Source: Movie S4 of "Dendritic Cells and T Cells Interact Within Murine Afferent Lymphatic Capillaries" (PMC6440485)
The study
The authors use intravital microscopy of mouse ear skin during inflammation to study how dendritic cells (DCs) and T cells behave in and around initial lymphatic vessels (capillaries).

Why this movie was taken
To film DCs and T cells together, each with its own colour. The ear skin of an hCD2-DsRed × Prox1-GFP mouse was inflamed by a contact-hypersensitivity response to oxazolone. LPS-matured, bone marrow-derived CD11c-YFP DCs were injected into the ear skin about 5 to 6 h before imaging. On-screen labels: yellow, DCs (transferred, YFP); red, T cells (the mouse's own, DsRed); green, lymphatics (Prox1-GFP). A title card opens the file, then there is a single panel. Frames come from 3D reconstructions of Z-stacks, taken every 30 s and played at 10 frames/s (300× accelerated). The printed clock (h:min:s) reads 0:59:30 at the end. Scale bar 30 µm.

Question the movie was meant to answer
How do the transferred DCs and the T cells move, and how are they positioned relative to each other and to the lymphatic capillary over time?

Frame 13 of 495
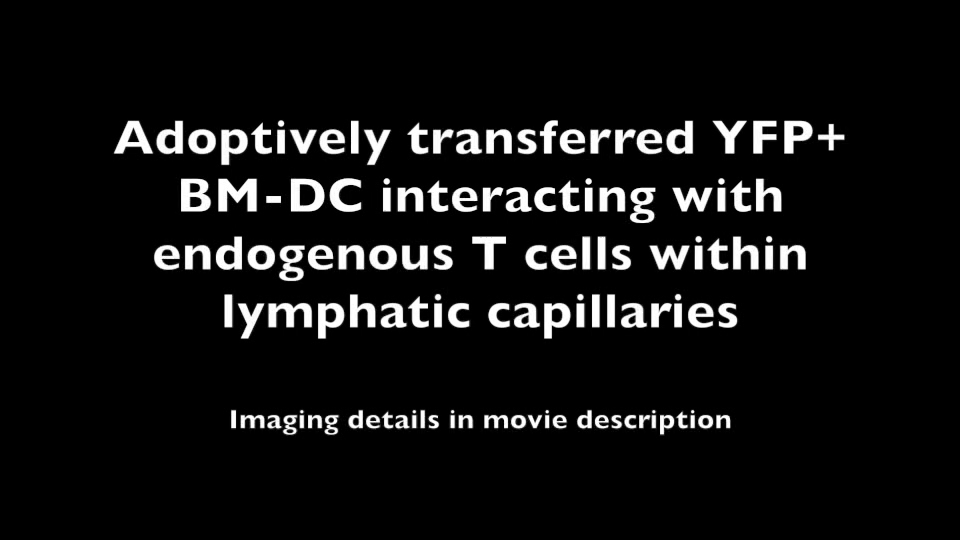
The system is the lymphatic exit route of inflamed mouse ear skin. Lymphatic capillaries are blind-ended tubes of Prox1-expressing endothelium, joined by discontinuous, button-like junctions that leave flaps through which leukocytes can squeeze. In other studies, matured DCs upregulate CCR7 and follow CCL21 made by the lymphatic endothelium into these vessels; many T cells leave skin by the same route. Once inside, leukocytes typically crawl along the endothelium, because capillary lymph flow is slow, and are carried passively only after reaching the contractile collecting vessels downstream.

Here, oxazolone contact hypersensitivity has inflamed the skin and should have recruited many of the mouse's own DsRed T cells. The LPS-matured YFP DCs have had 5 to 6 h in the tissue, time enough for some to have reached or entered capillaries. The experiment asks whether the two cell types merely share the vessel or meet and stay together there, which would slow or redirect their crawling.

This frame is only the title card, so it shows no cells and no state of the tissue. Its wording, DCs "interacting" with T cells "within" capillaries, is the authors' reading; the coming frames must show whether contacts last and whether cells lie inside the lumen rather than above or below it.

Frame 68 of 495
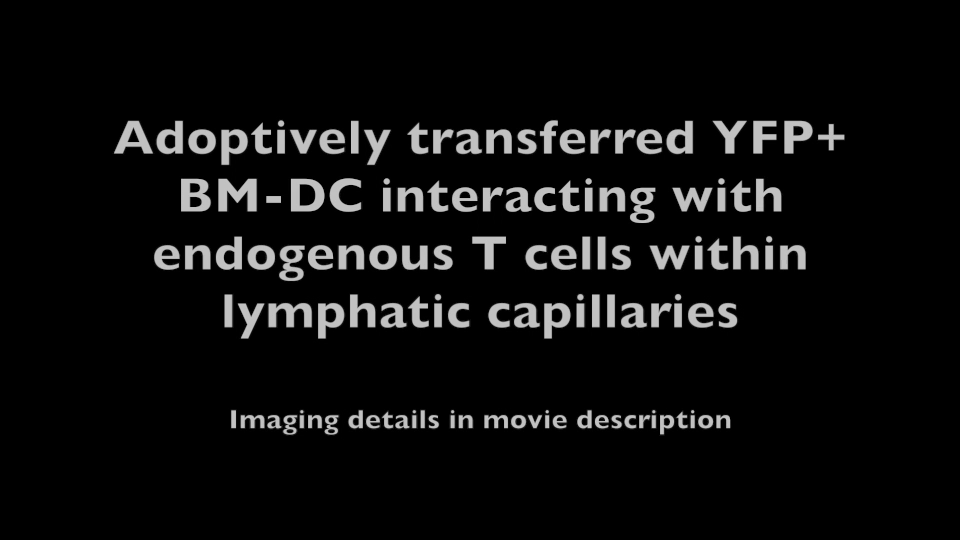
The DCs, T cells and lymphatic capillary are still unseen: the title card is only fading out, so no tissue time has passed and nothing can yet be said about how the cells behave.

When the tissue appears, three things will carry the most weight. A T cell that stops and stays against a DC over many 30 s time points would suggest adhesion, perhaps antigen-dependent; brief touches between cells that keep crawling would fit chance encounters in a narrow tube. Cells that turn along the vessel and stay within its Prox1-GFP outline would fit a position in the lumen, though a cell lying just above or below the vessel can look the same in a projected view. Finally, slow, shape-changing movement would indicate active crawling, whereas rounded cells swept along together would indicate transport by lymph.

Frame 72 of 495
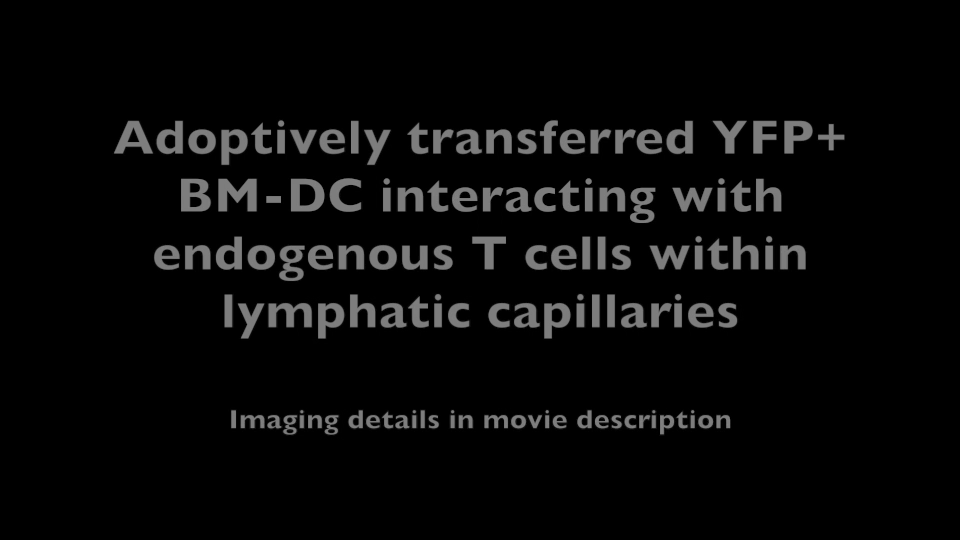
The DCs, T cells and capillary remain unseen: the title card is still fading, so no tissue time has passed and the system's state is unchanged as far as this movie can tell.

One point will matter once the cells appear. The T cells are the mouse's own, with a mixed set of receptors, and the DCs were matured with LPS and injected rather than loaded with a known antigen for those T cells. Few T cells would therefore be expected to recognise a given DC's peptide–MHC. If contacts nevertheless prove long, adhesion molecules such as ICAM-1 binding LFA-1, or simple crowding in a narrow vessel, would be at least as plausible as antigen recognition, and the movie alone could not separate them.

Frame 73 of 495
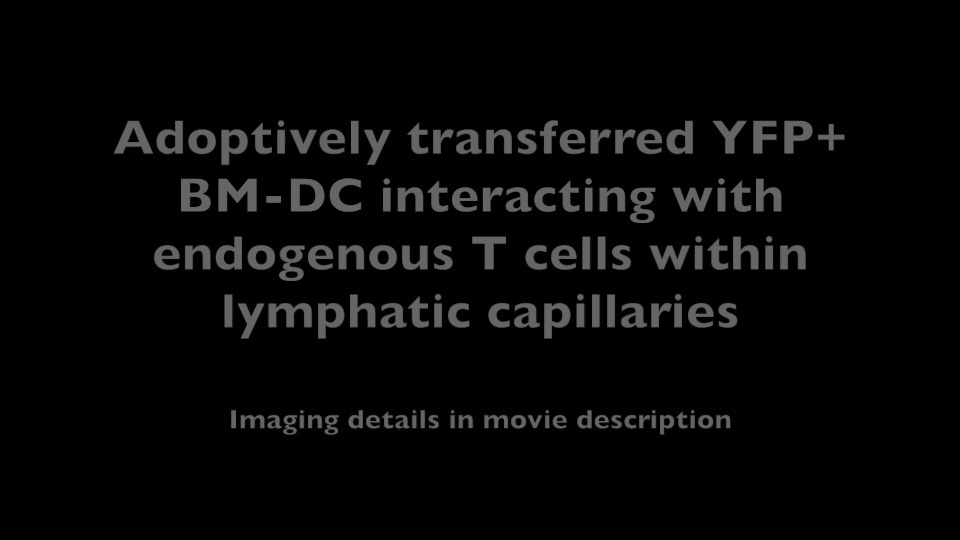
The DCs, T cells and capillary are still hidden behind the fading title card, so the tissue has not advanced in this interval, and nothing here supports or weakens the possibilities set out earlier for how the cells move or meet. The first tissue frame will have to serve as the baseline: which DCs and T cells already overlap the Prox1-GFP vessel, and which already touch each other. Any contact present at that point began before filming, so its full duration will be unknown and the movie can give only a minimum.

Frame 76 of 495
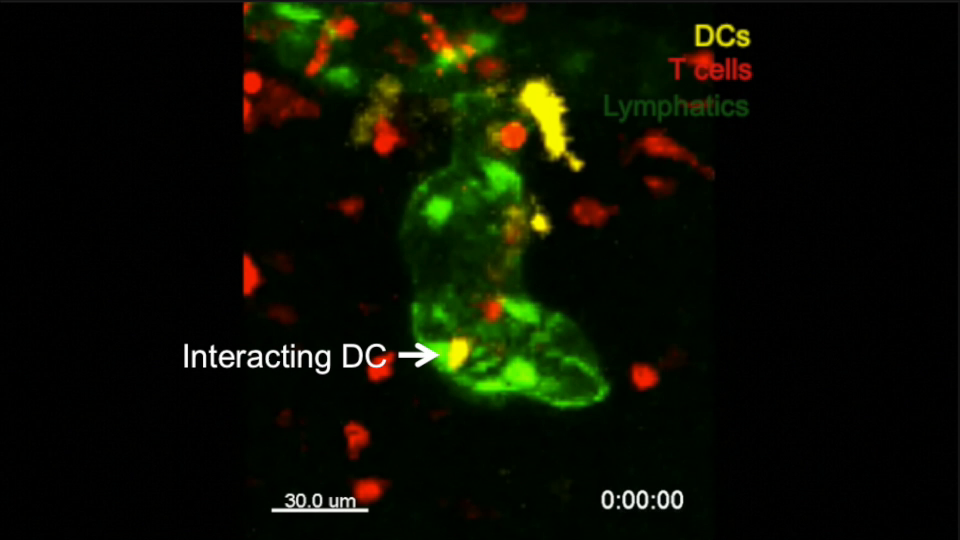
The capillary and the cells around it are now visible at tissue time zero, so this frame is the baseline. The Prox1-GFP endothelium forms a wide sac, roughly 35–55 µm across, that narrows toward neighbouring lymphatics and tapers at the opposite end, probably its blind tip. The brightest patches are probably the thick cell bodies around endothelial nuclei.

Most T cells lie scattered in the tissue outside, as expected of inflamed skin, while two overlap the vessel. The DC the authors mark as interacting lies within the outline beside the wall at the sac's bend, some 50 µm from the tip. It is compact, about 10 µm long, whereas a DC beside the narrow neck is stretched to about 30 µm, a shape that suits crawling through matrix.

The nearest clear T cell within the outline is more than a cell length from the marked DC, so no firm contact is evident there yet. The other T cell already overlaps a dim YFP-positive patch at the upper wall, perhaps a second DC or a fragment. Projection leaves the luminal position of all these cells unproven.

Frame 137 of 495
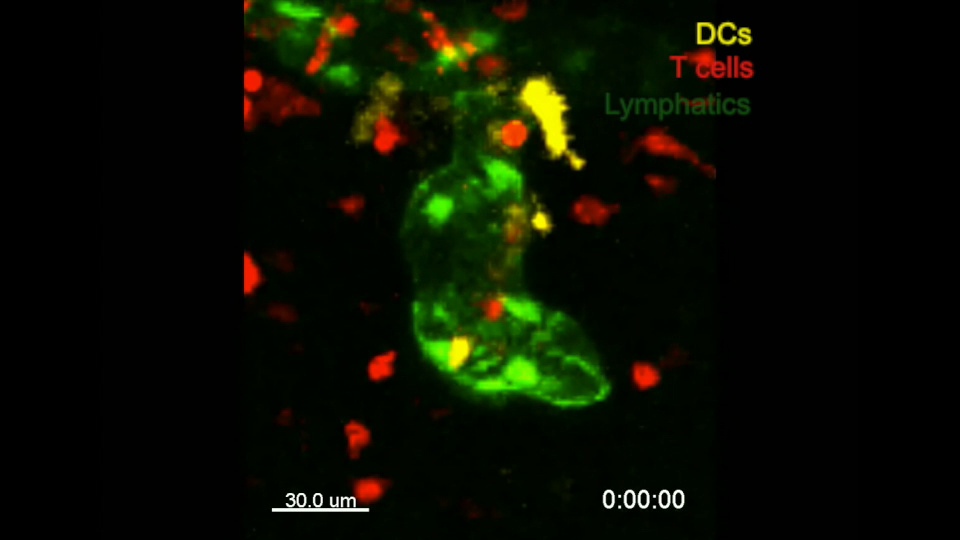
The DCs, T cells and capillary have not advanced: the clock still reads 0:00:00 and every cell keeps its shape and place, so this stillness is a held first time point and not evidence that the cells are arrested or adherent.

With the label gone, the baseline is more complete. A T cell it partly covered lies in the tissue just outside the vessel wall, about 25 µm from the marked DC. The nearest clear T cell within the outline is about 17 µm away, centre to centre. Either could approach the DC, but the outside cell would first have to cross the endothelium to meet it if the DC is truly luminal.

Outside the capillary, beside its neck, a T cell already overlaps a dim DC. They may be touching, or lying at different depths. If they touch, DC–T cell contact is not confined to the lumen, and this pair could serve as a comparison.

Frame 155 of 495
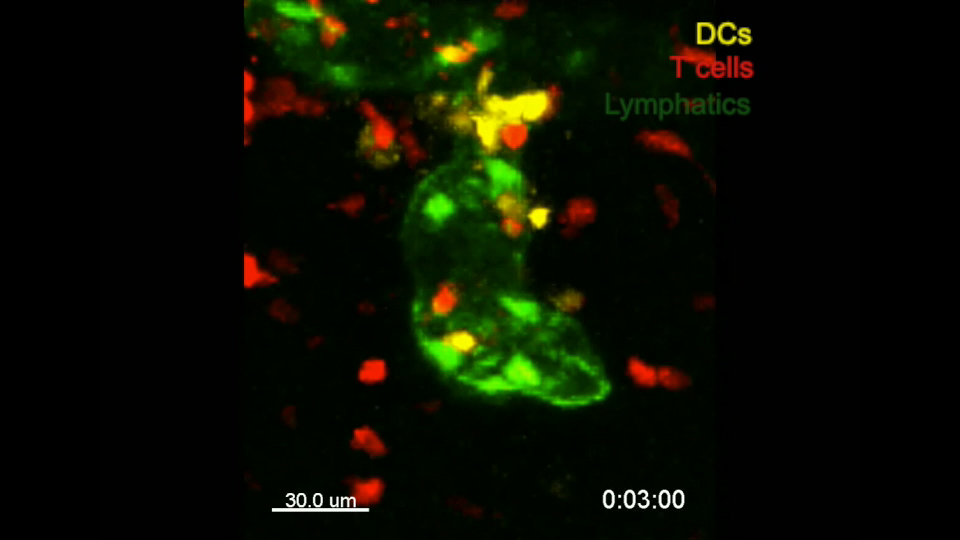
The T cell inside the vessel outline is crawling quickly: it crossed the sac in about 1.5 min, covering some 20 µm (roughly 13 µm/min), then slowed near the far wall and turned back toward the marked DC. Staying within the Prox1-GFP outline and turning at its edge supports crawling along the inner surface of the endothelium. A change of direction also argues against transport by lymph. Its net approach is only from about 17 to 14 µm, so it has not touched the DC, and one turn cannot show attraction.

The marked DC stays in place while changing orientation, so it is active but not travelling. Beside the neck, the large DC extends processes, pulls in its tail and moves across the neck, where it now overlaps a round T cell that has barely moved. It may be heading for entry, or passing over or under the vessel. The dim DC–T cell pair outside still overlaps after 3 min although the DC has shifted about 12 µm, which makes real contact possible but unproven.

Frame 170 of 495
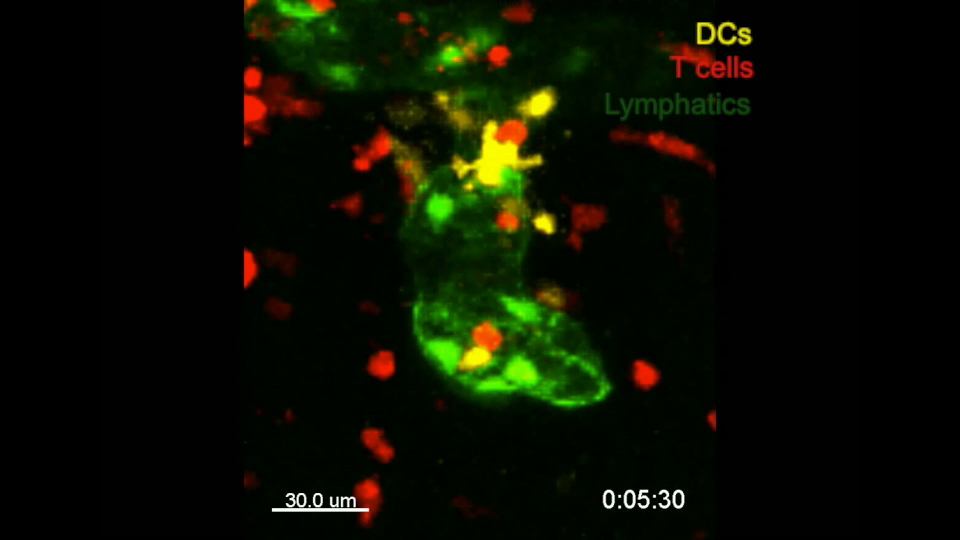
The crawling T cell has met the marked DC, their first apparent contact. It moved about 10 µm off the wall in the first 30 s, then slowed to roughly 4–5 µm/min, dimming and brightening again, probably as it changed depth. By 5:00 it was almost touching, and at 5:30 it rounds up against the DC, with centres about 8 µm apart. Slowing fits adhesion only weakly because it began before contact. The DC also changes shape and creeps several micrometres away from the wall, so both cells are motile and a chance encounter remains possible.

Near the neck, the large DC advances by extending a branching front and drawing its body forward, then spreads fine processes over the sac's shoulder. One reaches past the Prox1-GFP outline, so full entry is not evident. The rear body left behind is probably a second DC. The T cell at its back barely moves.

The dim DC outside has separated from its earlier T cell and now overlaps another, which argues against a durable bond in that first pair.

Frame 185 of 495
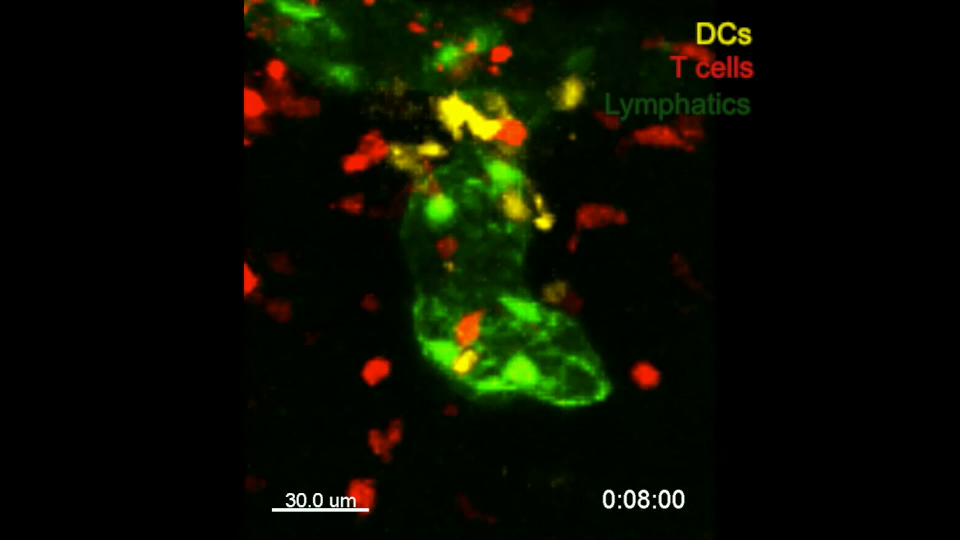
The first contact in the sac proves brief: by 6:00 the T cell has pulled away from the marked DC, and by 6:30 their centres are about 17 µm apart. It then turns back, elongates, and by 8:00 lies almost against the DC again, at about 10 µm. Leaving within 30 s argues against firm arrest. The return fits local DC-derived cues, but also repeated encounters between two motile cells in a confined space.

Another T cell leaves the dim YFP-positive patch at the upper wall, which it had overlapped from the start until 5:30, and crosses the upper sac at about 8 µm/min while the patch stays put. That pairing outlasted the marked DC's first contact yet also ended, if the two were at the same depth. The T cell dims on the way, probably as it follows the curved endothelium.

At the neck, the large DC retracts its fine processes, then re-extends and draws its body away from the sac, weakening the idea that it was entering there. It has touched the stationary round T cell in projection at every time point since 1:00, about 7 min. That makes adhesion more plausible for this pair, though their depths remain unresolved.

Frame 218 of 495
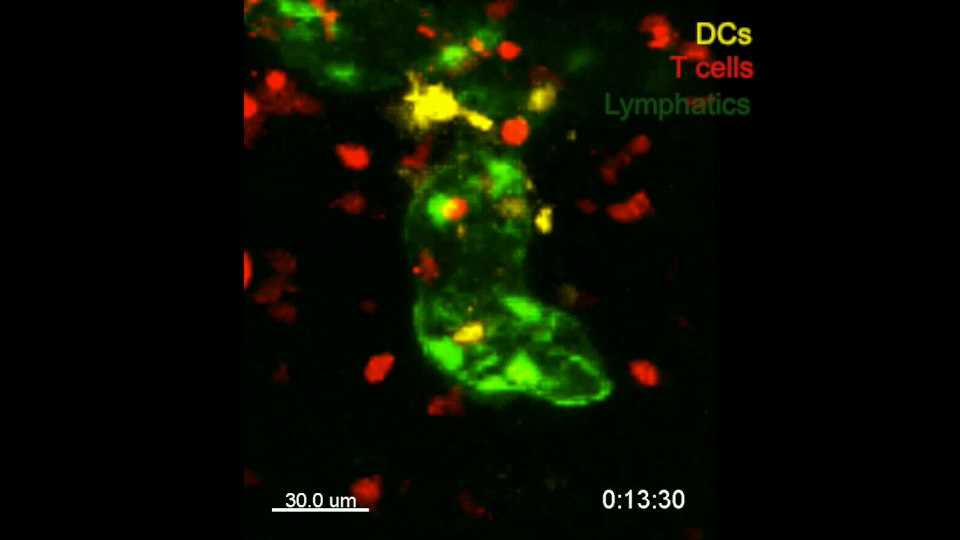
The second meeting in the sac lasts longer than the first, but it also ends. By 8:30 the T cell overlaps the marked DC, then slides alongside it, and a dim T cell still lies at the DC's edge at 11:00. By 11:30 the DC is alone, with a dim T cell, probably the same one, about 18 µm away. About 2.5 min of contact without arrest fits weak adhesion or crowding better than a stable synapse. The DC meanwhile creeps some 9 µm deeper into the sac, at under 2 µm/min, far slower than the T cells.

The other T cell in the upper sac brightens and skirts a bright endothelial cell body, reversing without flow-like drift. This supports crawling along the endothelium.

At the neck, the large DC pulls away between 11:30 and 12:00, after about 10 min against the round T cell in projection, the longest pairing so far. Only a trailing process still points toward that T cell. The T cell stays rounded and in place, so its immobility did not depend on this DC, weakening my earlier case for adhesion between them.

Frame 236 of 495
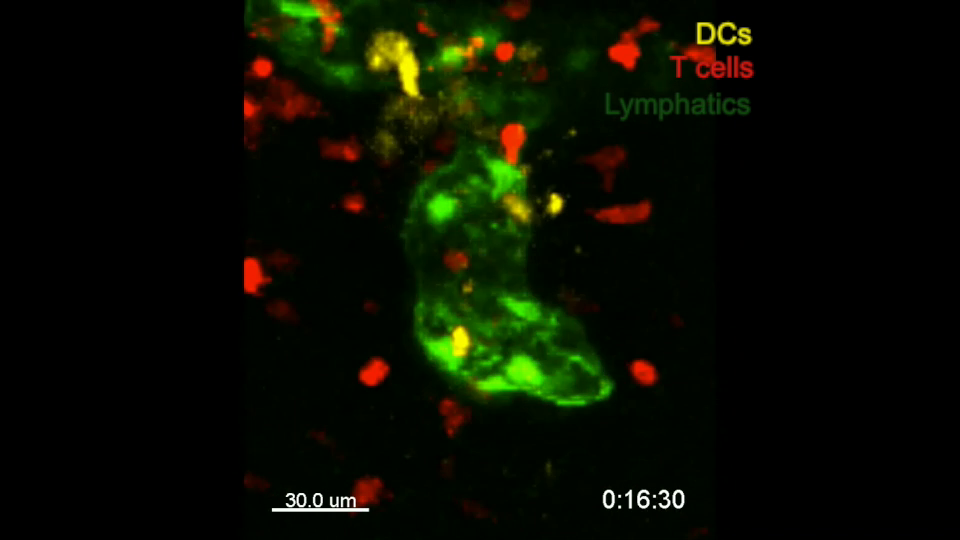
The sac supports repeated, short T cell–DC meetings. A T cell, probably the earlier visitor, brightens and moves quickly toward the marked DC until 14:00. It then pauses about 13–15 µm away for some 1.5 min and elongates along the wall. By 16:00 an elongated body lies beside the DC, centres about 7 µm apart. It is probably this T cell, although DsRed over bright Prox1-GFP can mimic a DC in the merge. By 16:30 the DC is alone and has rotated almost in place, so the apparent contact lasted a minute at most.

The second T cell leaves the endothelial cell body it had been skirting and crawls some 16 µm deeper into the sac while dimming, which suggests a change of depth.

At the neck, the round T cell, stationary until now, extends a process onto the sac's shoulder from 15:30. This shows it was paused, not inert, and may be a probe before entry. The large DC withdraws its trailing process and stretches toward the neighbouring lymphatic, further weakening the case for entry here.

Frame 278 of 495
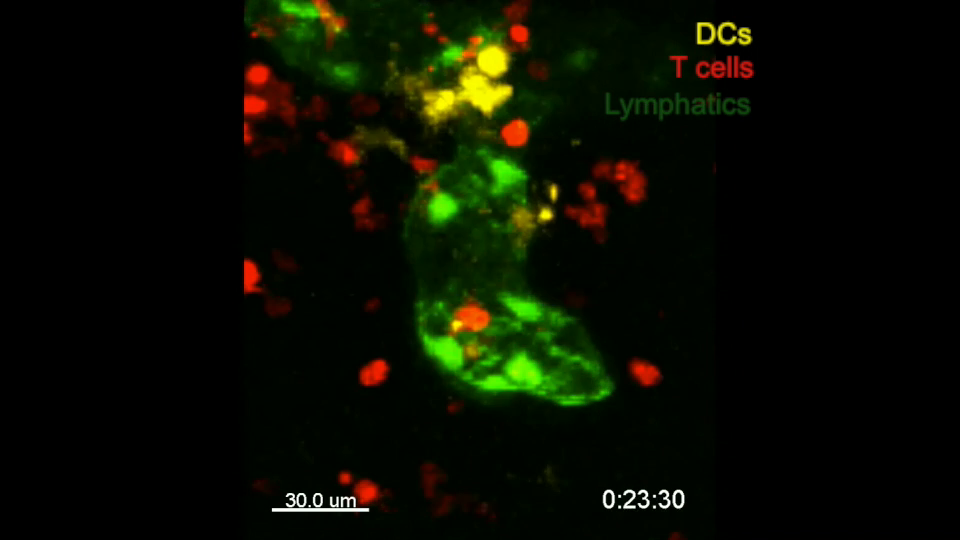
A T cell in the sac now pairs for minutes with a YFP-positive speck rather than with the marked DC's body, and a second T cell joins it. The speck moves down to the DC by 18:30, when a dim T cell appears at the DC's edge and stays only until about 19:00. The speck then moves off, and from 20:00 the brighter T cell stays against it through 23:30, crawling several micrometres with it, some 12–15 µm from the DC. The second T cell pauses for about 3 min, then descends at roughly 5 µm/min until the two T cells merge in projection. Shared chemokine cues, adhesion or crowding could each explain this; two motile T cells converging does not by itself show antigen recognition.

The speck may be a DC process with an unseen link, a fragment, or debris carried by the T cell. The DC itself keeps a compact body beside the wall until 22:00, then dims close to the same place, probably by changing depth or spreading.

At the neck, the round T cell retracts its process by 20:00, so the probe did not lead to entry. The large DC comes back toward it, showing that its retreat was exploratory, and a rounded YFP body, perhaps another DC, lies alongside.

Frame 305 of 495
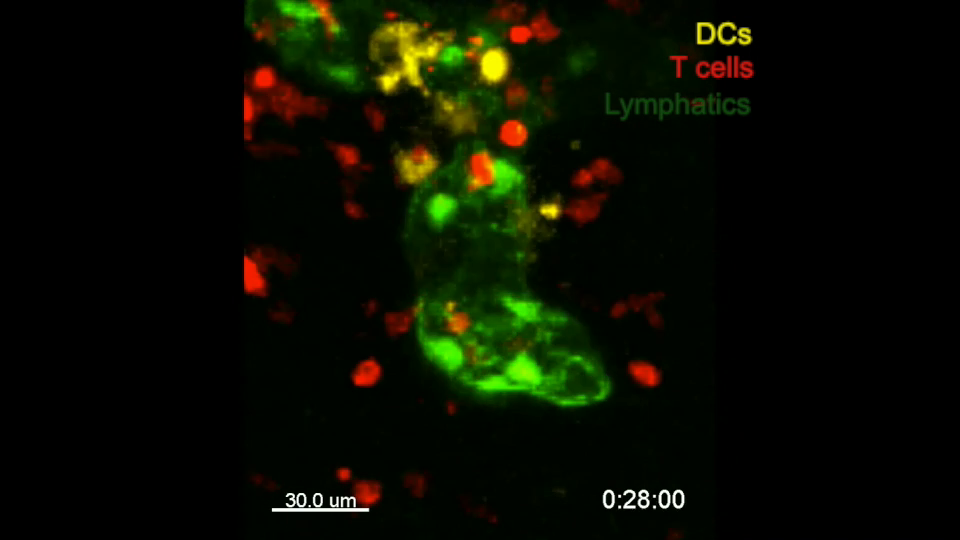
The sac's two T cells now behave differently. By 24:00 they are separating; one crawls back toward the neck at up to 18 µm/min, while the other stays against the YFP-positive speck, moving only a few micrometres through 28:00, when it dims. Unless the two exchanged identity while merged, the pairing has lasted at least 8 min, which makes adhesion more plausible and general crowding less so. The marked DC remains only as a dim patch near the wall, usually 9–19 µm from the speck, so the T cell's partner is probably a DC process or debris and not the DC body.

At the neck, a different T cell passes the round T cell by 26:30 and moves into the sac outline at about 10 µm/min. The departing one reaches the endothelial cell body at the shoulder at 26:30 and is then lost, so its exit is not shown. Two T cells heading in opposite directions would fit active crawling, not lymph transport.

Outside, a T cell meets YFP fragments beside the wall from 25:30, and a dim DC compacts at the sac's shoulder, overlapping another T cell. Lasting associations are therefore not unique to the lumen. The large DC again withdraws toward the neighbouring lymphatic.

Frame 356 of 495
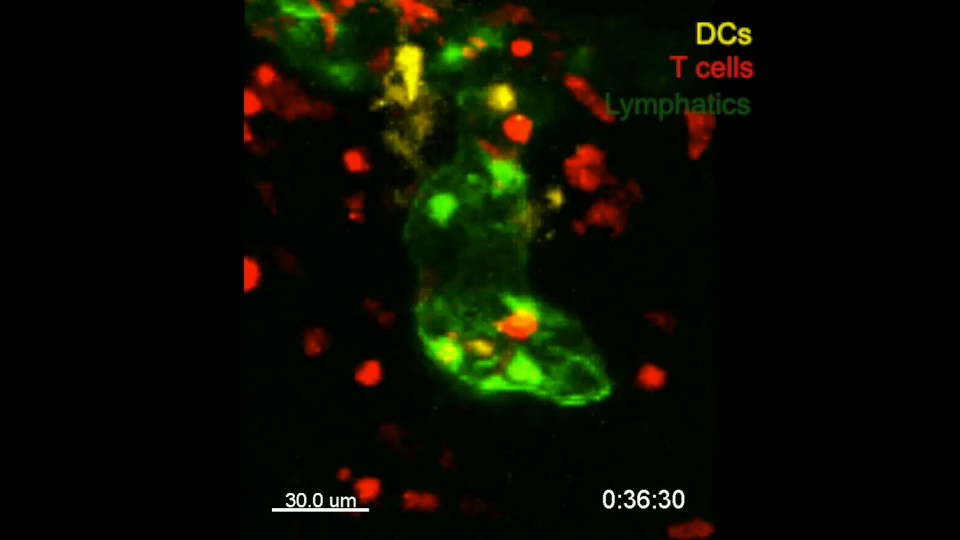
The T cells inside the sac are searching the capillary rather than settling on a DC. The T cell that paused at the neck leaves its endothelial cell body at 29:30, crosses the upper sac and follows the opposite wall down to another endothelial cell body by 32:00. It covers nearly 60 µm at about 24 µm/min, against the expected direction of drainage, which is strong support for active crawling. From 32:00 to 34:00 it and the other T cell repeatedly meet where the DC had dimmed, so their identities become uncertain. One reaches the wall at 35:00, and a T cell crosses about 28 µm to the far wall by 36:30.

The other T cell leaves the YFP speck by 30:30, ending an association of about 9 min. The speck stays behind and then shifts about 10 µm without touching a T cell, making it less likely that the T cell was carrying it as debris. The marked DC's dim patch is barely detectable around 31:00, but at 36:30 a YFP body brightens within a few micrometres of where it faded. A yellowish wall patch could be DsRed over Prox1-GFP.

Outside, the T cell beside the wall also separates from its YFP fragments, by 35:00, and the shoulder T cell elongates away from its dim DC. Contacts thus end on both sides of the wall.

